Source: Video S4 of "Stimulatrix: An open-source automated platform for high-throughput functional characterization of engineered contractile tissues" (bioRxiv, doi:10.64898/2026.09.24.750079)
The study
The authors build engineered human cardiac tissues (iPSC-derived cardiomyocytes with cardiac fibroblasts) and skeletal muscle tissues (primary myoblasts) in fibrin-based gels, each held between one rigid and one flexible silicone (PDMS) pillar in a multiwell plate. A digital microscope on a motorised stage inside the incubator films the flexible pillar from below; its displacement is converted to force.

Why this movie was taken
It is an example of conventional computer-vision tracking (pyramidal Lucas-Kanade optical flow), which the authors compare with deep-learning segmentation and manual annotation of the pillar. Single colour view, no fluorescent markers. The yellow circle labelled P1 is the point followed by the software; the yellow line is presumably its path. P1 is a computed overlay, not part of the sample. The file has 227 frames; frame interval and scale are not given. Whether this tissue is cardiac or skeletal, and whether it is electrically stimulated, is not stated for this movie.

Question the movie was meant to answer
How does the pillar move during the recording, and how does the tracked point behave relative to it?

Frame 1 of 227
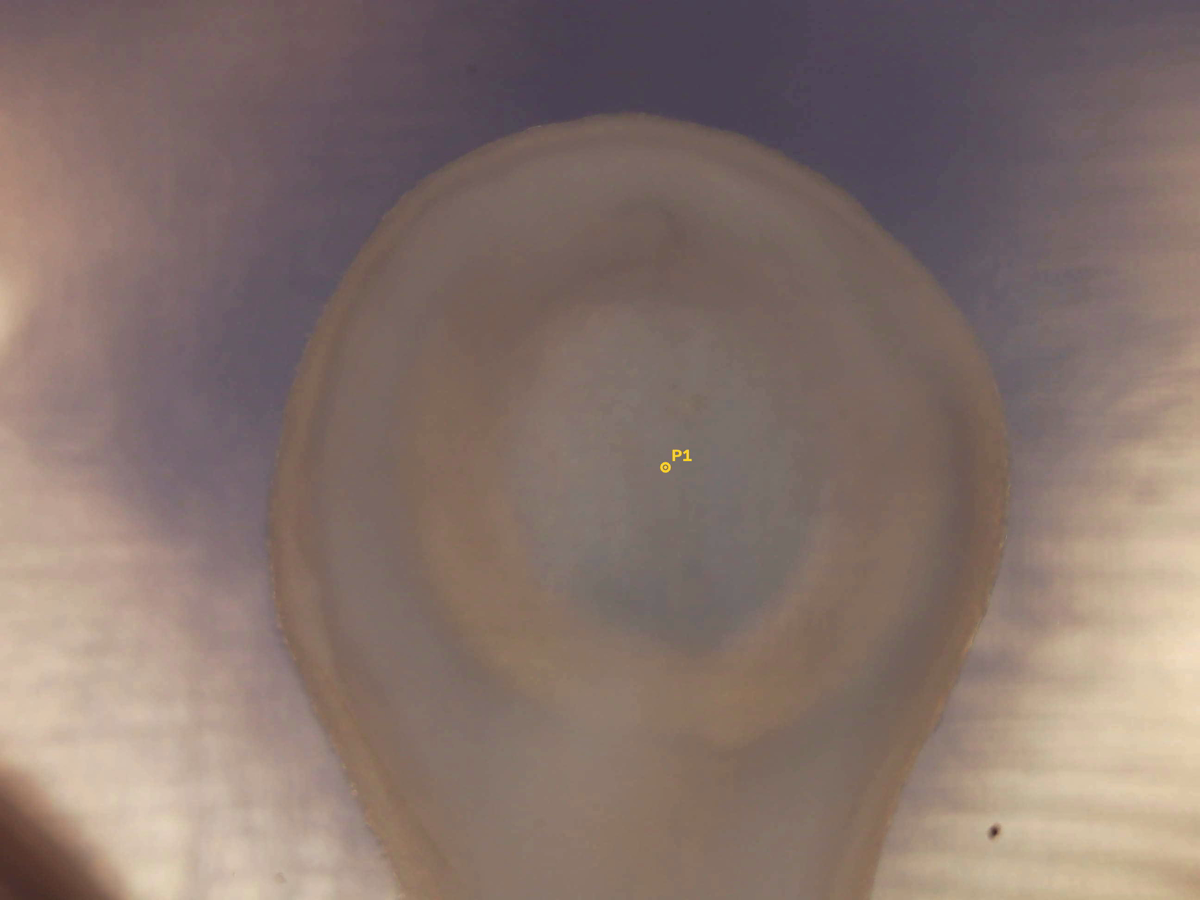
An engineered muscle tissue, cardiac or skeletal, has compacted around the flexible silicone pillar and forms a smooth-edged, bulb-shaped cuff. Its flanks converge into a shaft that presumably runs to the rigid pillar, out of view. The pillar is seen end-on as the wide circle that takes in both the paler disc and the blurred ring around it; the authors outline it this way in their companion versions of this recording (Videos S5 and S7). The disc is therefore only its central part, probably where less tissue covers it. In such constructs, cells remodel the fibrin and pull it tight, so the tissue carries passive tension even at rest. When calcium rises in the myocytes, myosin pulls on actin, the sarcomeres shorten, and force passes through the matrix to the pillar. The pillar should then bend along the shaft, toward its rigid partner, and recoil elastically as the cells relax. Its stiffness converts displacement into force.

The clean outline and continuous shaft show a cohesive tissue still attached to its anchor. Individual cells and striations cannot be resolved, and one frame cannot tell rest from contraction, so this position is only a starting reference. P1 sits within the pale disc, near the pillar's centre, where there is little texture for optical flow to hold. The test is whether it stays with the pillar once the tissue pulls, or slips and misreports the contraction.

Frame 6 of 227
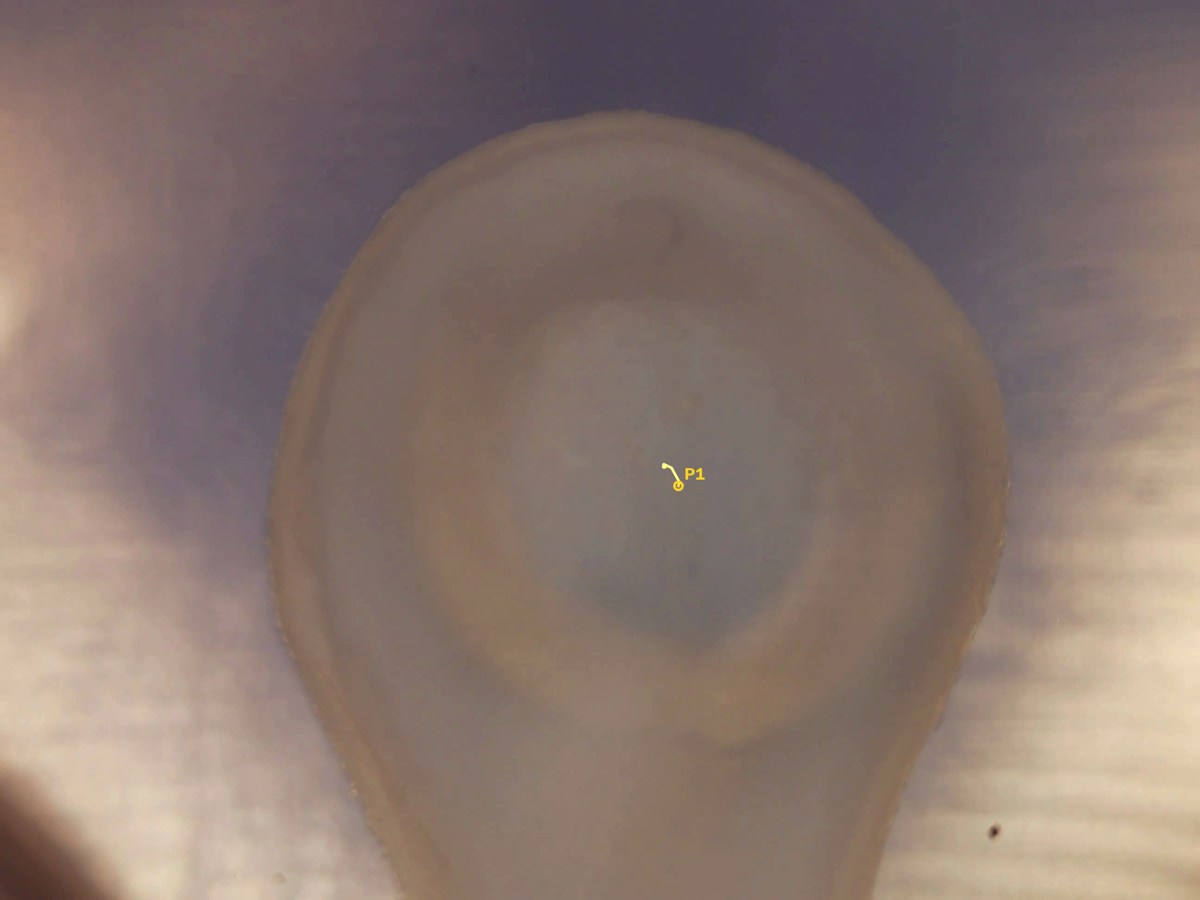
The tissue is finishing a relaxation rather than starting from rest. Over the first three or four frames the cuff's far edge and the pale disc at the pillar's centre settle a last few pixels away from the shaft, while the background stays still, and then they hold. This is probably the slow tail of a twitch that peaked just before the recording: most cross-bridges have presumably detached, and the pillar's stiffness brings the tissue back to balance with its steady passive tension. No new pull toward the shaft follows by frame 6.

P1 does not stop where the tissue stops. It barely moves at first, then slides sideways and shaftward, mostly in the later frames. Since the cuff and disc do not travel with it, this is most likely tracker slip. The nearly featureless disc offers few gradients to lock onto, so flicker and compression noise can probably carry the point. The shaftward part of this drift would be misread as active force. The slip I expected under load has begun while the tissue is coming to rest.

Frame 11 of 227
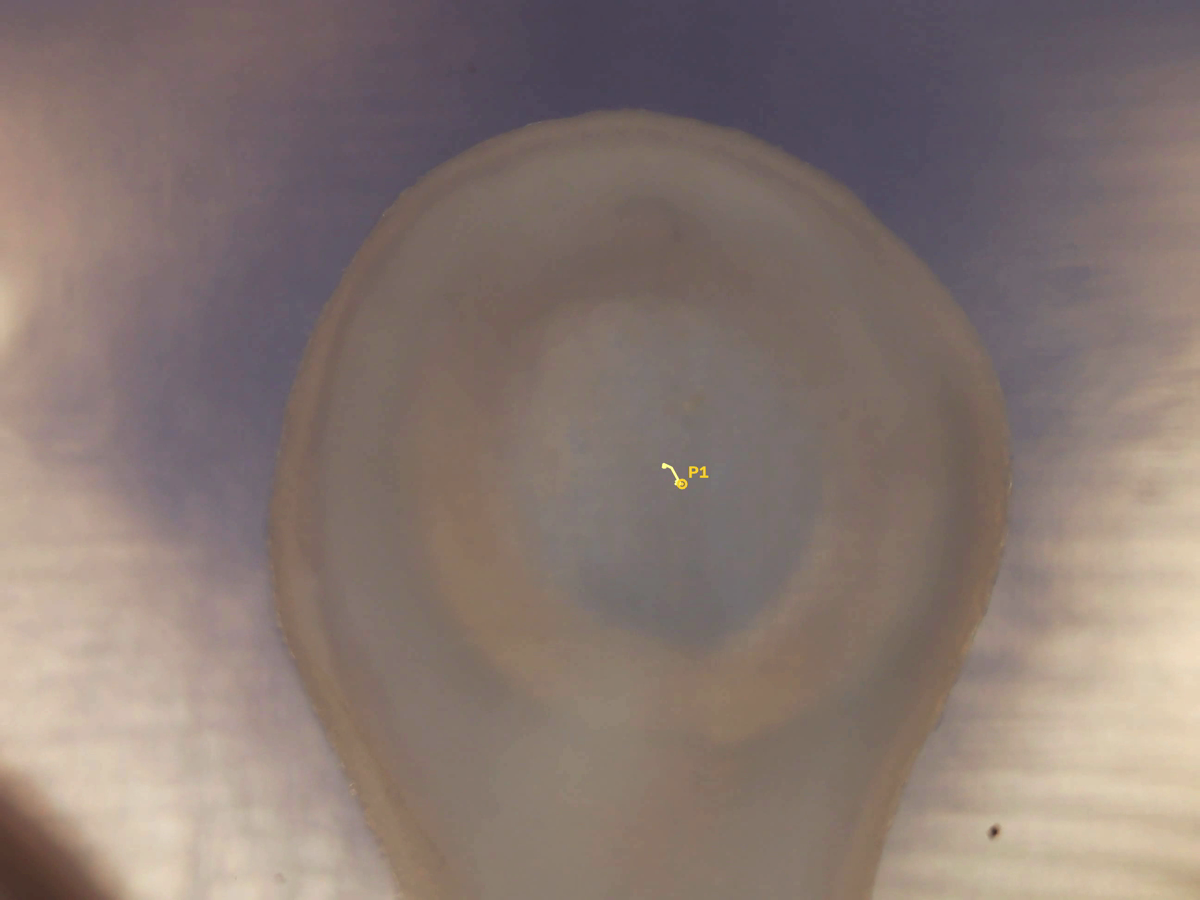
The tissue still holds its resting geometry, with no resolvable twitch. The cuff's far edge, its flanks and the pale disc keep their places to within the frame-to-frame flicker, so fibrin tension and pillar stiffness appear to stay in balance. Any sarcomere shortening here is too small to bend the pillar measurably, or the myocytes are between activations; the unknown frame interval leaves both possible.

P1 has stopped its directed drift and now jitters within a few pixels around its displaced position, without going back to where it began. Elastic recoil would bring pillar and point back together, and a sustained contraction would hold the whole cuff shaftward; neither is seen. This supports tracker slip over tissue force. Since optical flow works from frame to frame, the early error is probably carried forward as a false baseline offset, which would read as steady tension the muscle did not generate.

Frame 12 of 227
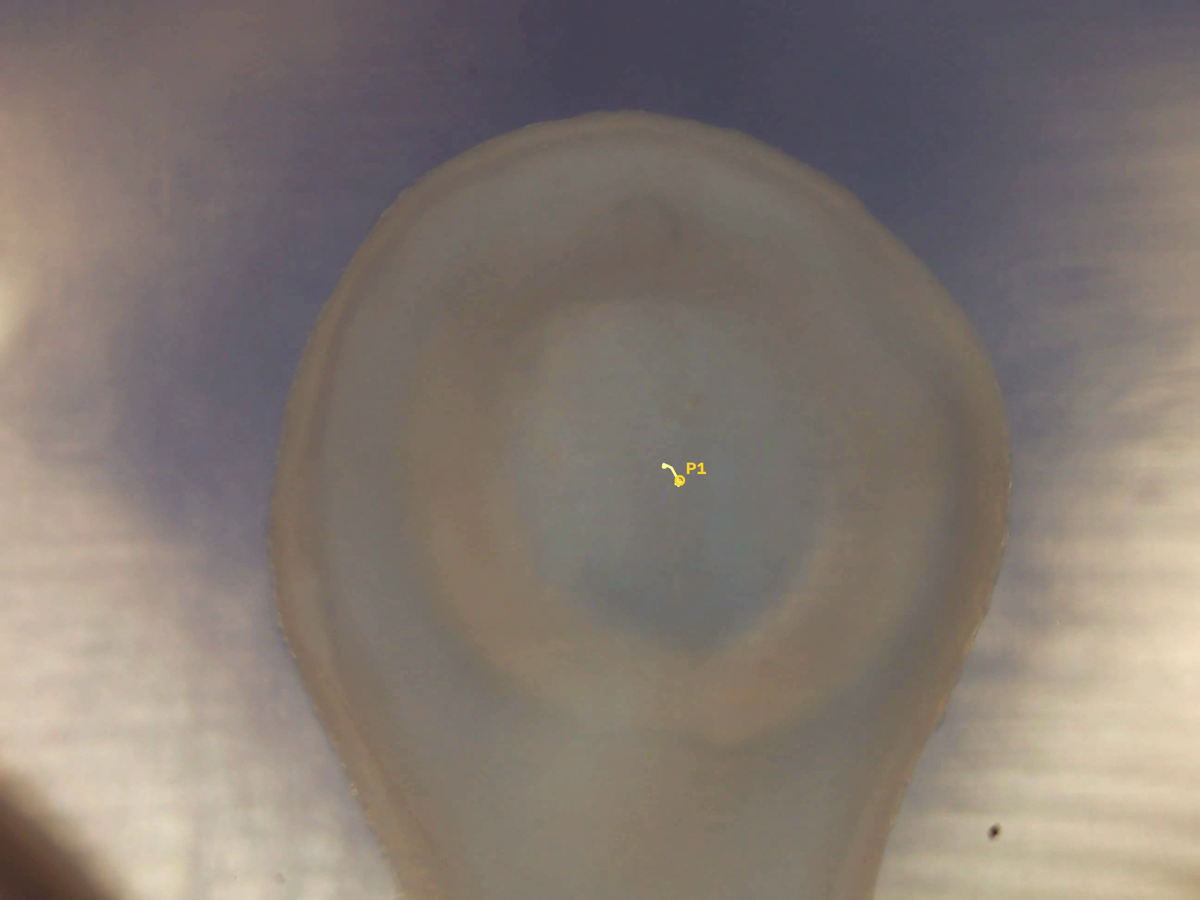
The tissue did not visibly contract or relax over this single frame step. The small irregularities along the cuff's margin stay in register, and the flanks and the pale disc at the pillar's centre hold their places, so passive tension and pillar stiffness still appear balanced. The tint shifts across tissue and surrounding bath alike, which points to lighting or camera balance rather than to any change in the myocytes.

P1 steps back a few pixels, away from the shaft and partly along its earlier path. Taken alone, this would read as slight relaxation, but a recoiling pillar should carry the disc and its tissue cuff with it, and neither follows. The step is about the size of the jitter already seen and leaves most of the offset in place. Optical flow assumes steady brightness, so the tint change could probably nudge a point on such smooth material.

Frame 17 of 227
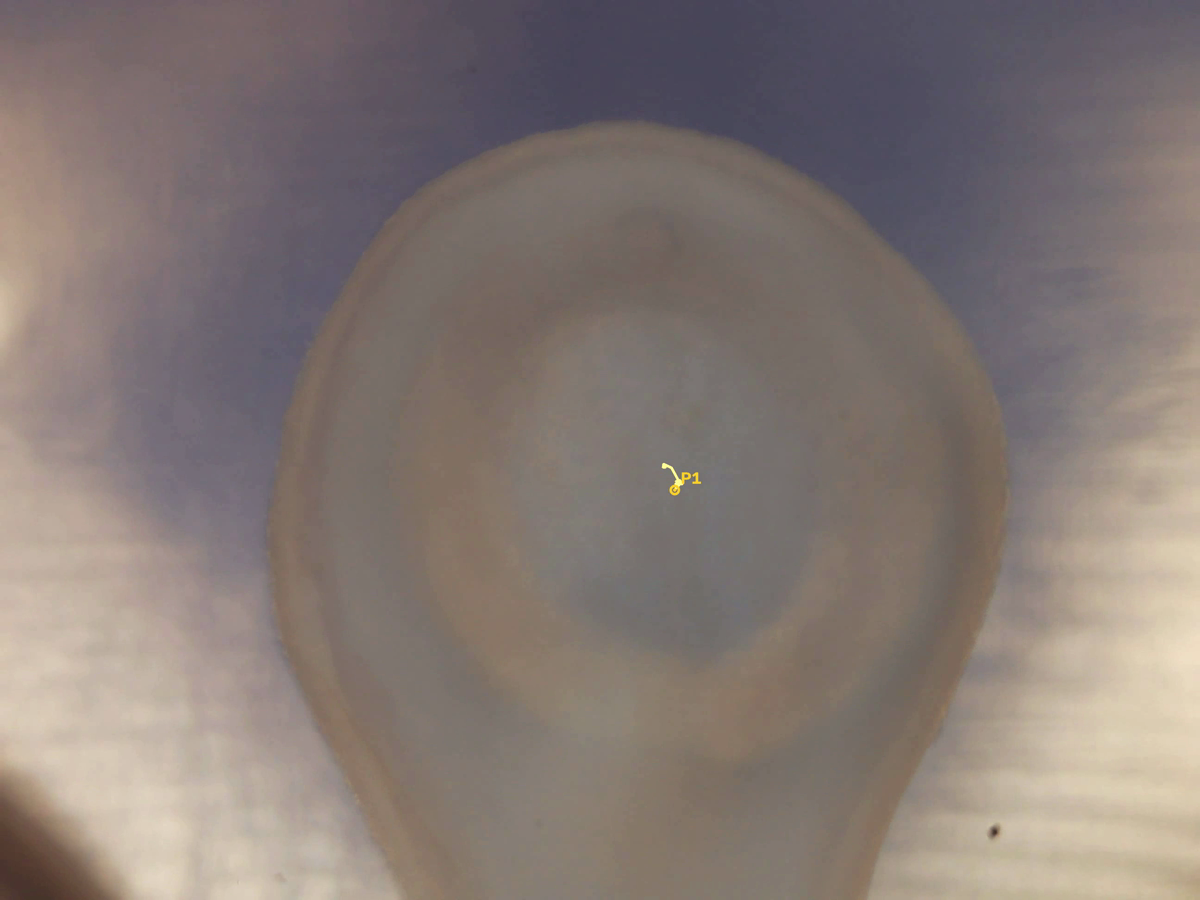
The tissue now makes its first visible pull. After several frames at rest, the cuff's far edge, the pale disc and the tissue between them shift together toward the shaft, slightly at frame 16 and mostly at frame 17, while the surrounding background stays put, so stage movement is unlikely. This is the direction expected if myocytes shorten along the shaft and bend the flexible pillar toward its rigid partner. The late, abrupt onset suggests many cells activating nearly together rather than slow matrix compaction. The movie cannot show whether that activation is spontaneous or paced, and the peak may not have been reached.

P1 moves shaftward by about the same amount as the cuff and disc, with a small sideways component. My expectation that it would slip under load is not borne out so far: it registers this pull reasonably well, though from the offset baseline left by its earlier drift. Relative displacement is therefore more trustworthy here than absolute position.

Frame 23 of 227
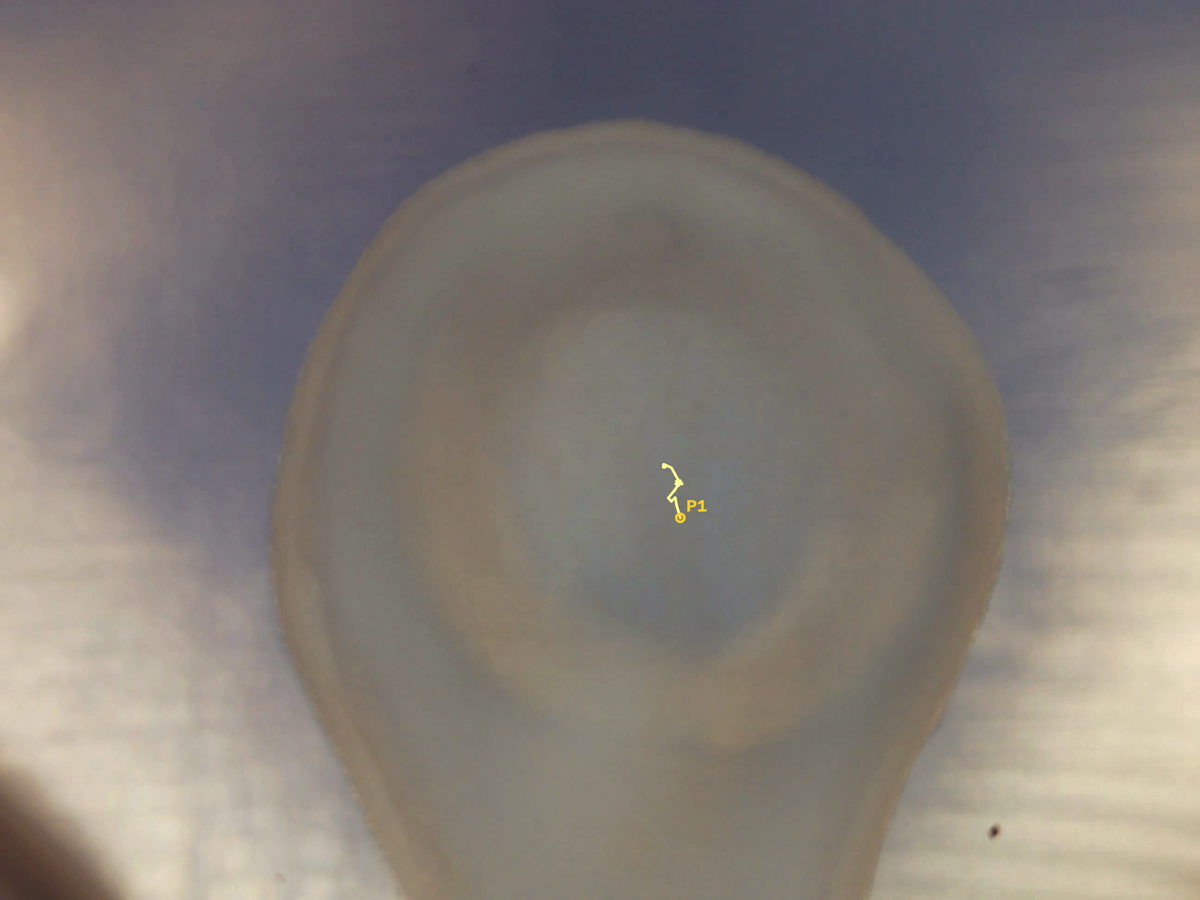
The tissue completes its pull and begins relaxing, which makes this a transient twitch. The cuff's far edge and the pale disc move together toward the shaft through frames 18 and 19, almost stall around 20, then recoil with growing speed to roughly their frame 17 position, while the background stays fixed. Since frame 17 was already partly contracted, relaxation may be unfinished. The slow turn at the peak probably marks falling calcium and detaching cross-bridges, after which the bent pillar's elastic energy and the stretched matrix drive the return. A brief, whole-cuff twitch suits synchronized cardiac or single-pulse skeletal activation, so it does not settle the tissue type.

P1 follows less than half of the cuff's further pull, backs up slightly, then runs shaftward during frames 22 and 23 as the tissue recoils the other way. My earlier view that it registered the pull reasonably well does not hold up: relative displacement is unreliable too, and this trace would report rising force in a relaxing muscle.

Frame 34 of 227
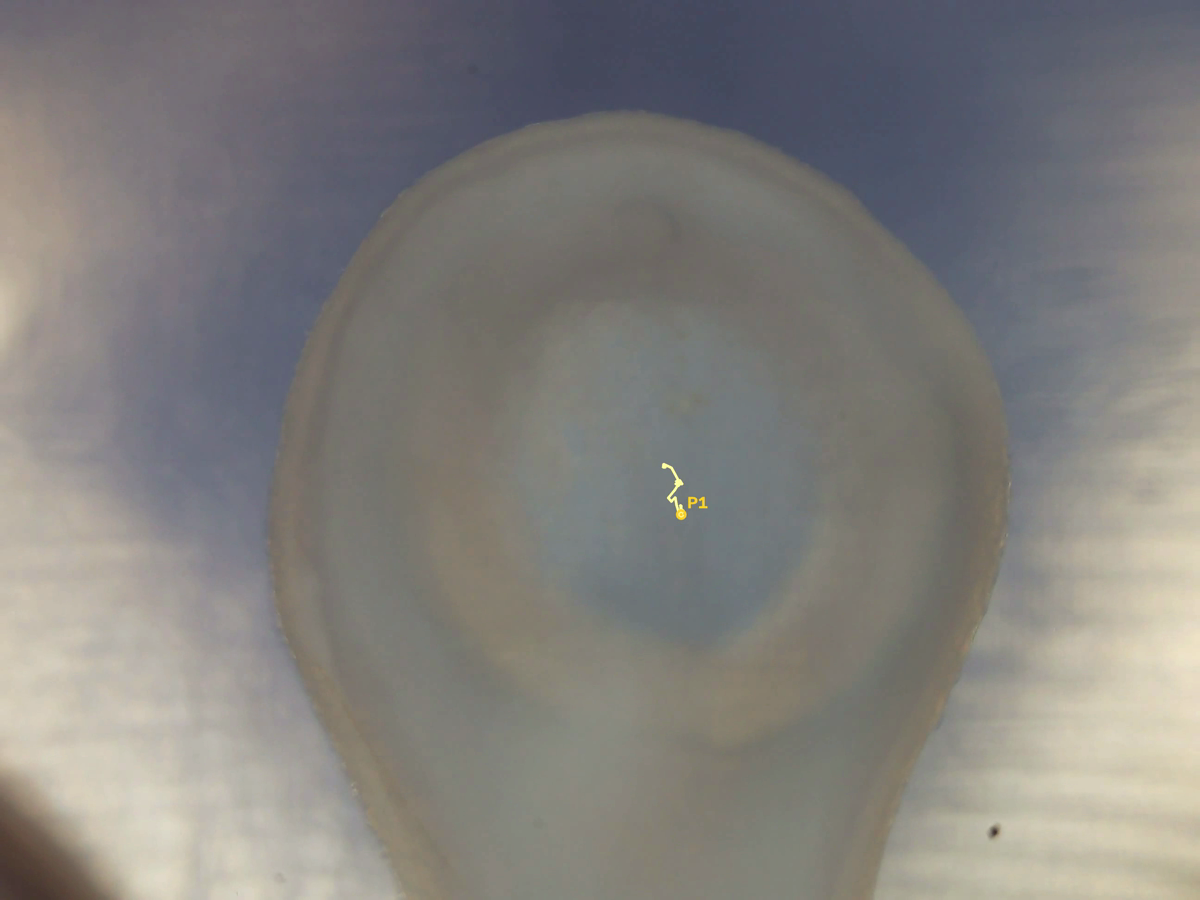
The tissue finishes relaxing and then rests. Between frames 23 and 25 the cuff's far edge and the pale disc recoil a last short distance away from the shaft, then hold that position through frame 34. This confirms that relaxation was still incomplete at frame 23. The plateau fits a return to passive balance: with most cross-bridges probably detached, the pillar's stiffness again opposes only the steady tension of matrix and cells. No second twitch appears in these frames, so this single whole contraction cannot reveal a rhythm or separate spontaneous beating from pacing.

P1 backs up with the final recoil, somewhat farther than the tissue moves, but then creeps shaftward by about a quarter of a twitch-length while the muscle stays still. It remains well shaftward of its starting point, so the offset has grown beyond that of the first rest period. Read as force, this would suggest incomplete relaxation or rising resting tension, which the stationary cuff and disc do not support; accumulated tracker drift is more likely.

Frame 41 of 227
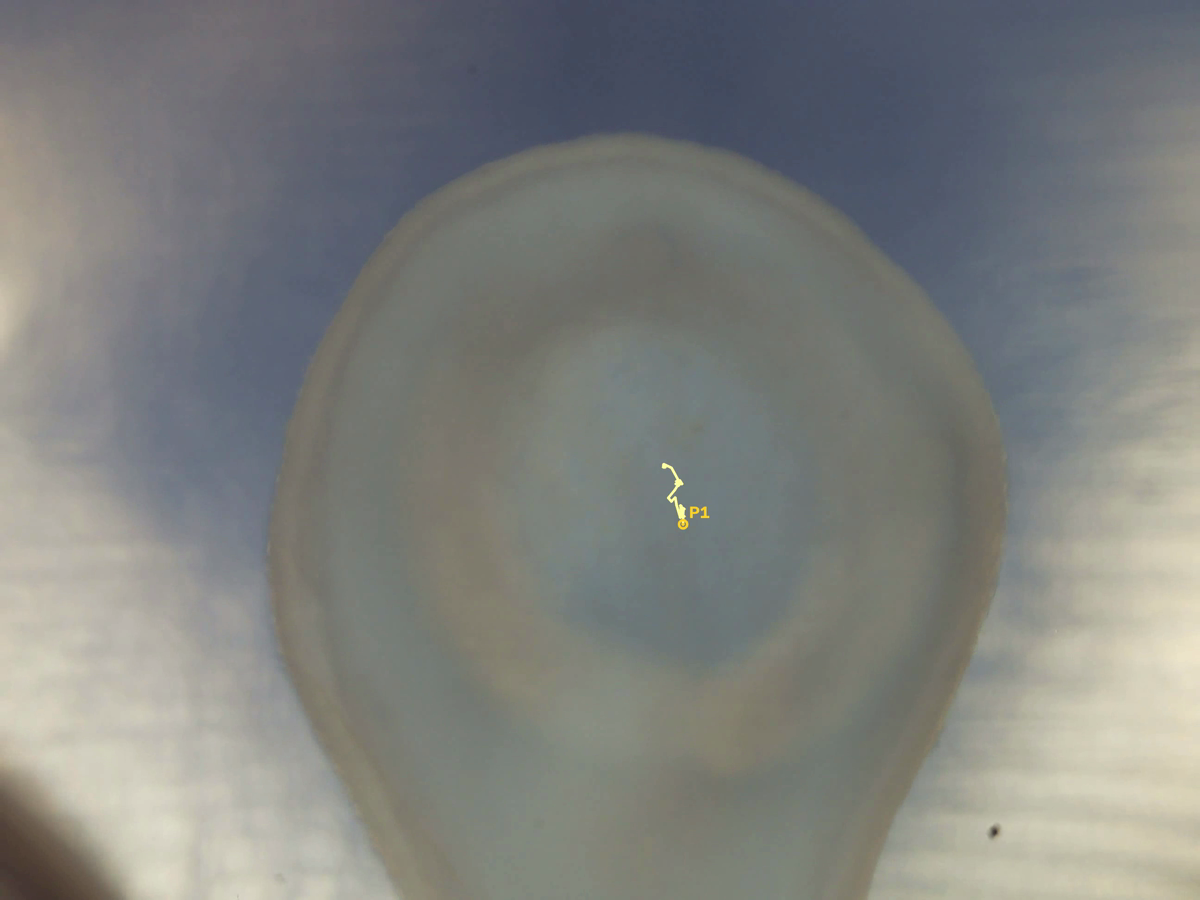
The tissue rests through frame 38, then starts a second pull. The cuff's far edge, the pale disc and a faint speck within it begin to shift shaftward at frame 39, move clearly at 40 and much further at 41, while the background stays still. The myocytes are probably activating together again as calcium rises and cross-bridges re-form. The visible onset falls 23 frames after the first, with the same small-then-large start, so the tissue recovered enough between twitches to be excited again. One interval cannot establish a rhythm, and pacing and spontaneous beating both remain possible. The tissue is only a little over halfway through a pull the size of the first, so the peak probably lies ahead, and the softened margin could be motion blur or the bending pillar shifting the tissue out of focus.

P1 first backs up while the tissue rests, reversing most of its earlier creep, then follows the pull in the right direction but covers only about 60% of the speck's travel. It would therefore detect this twitch but understate its force.

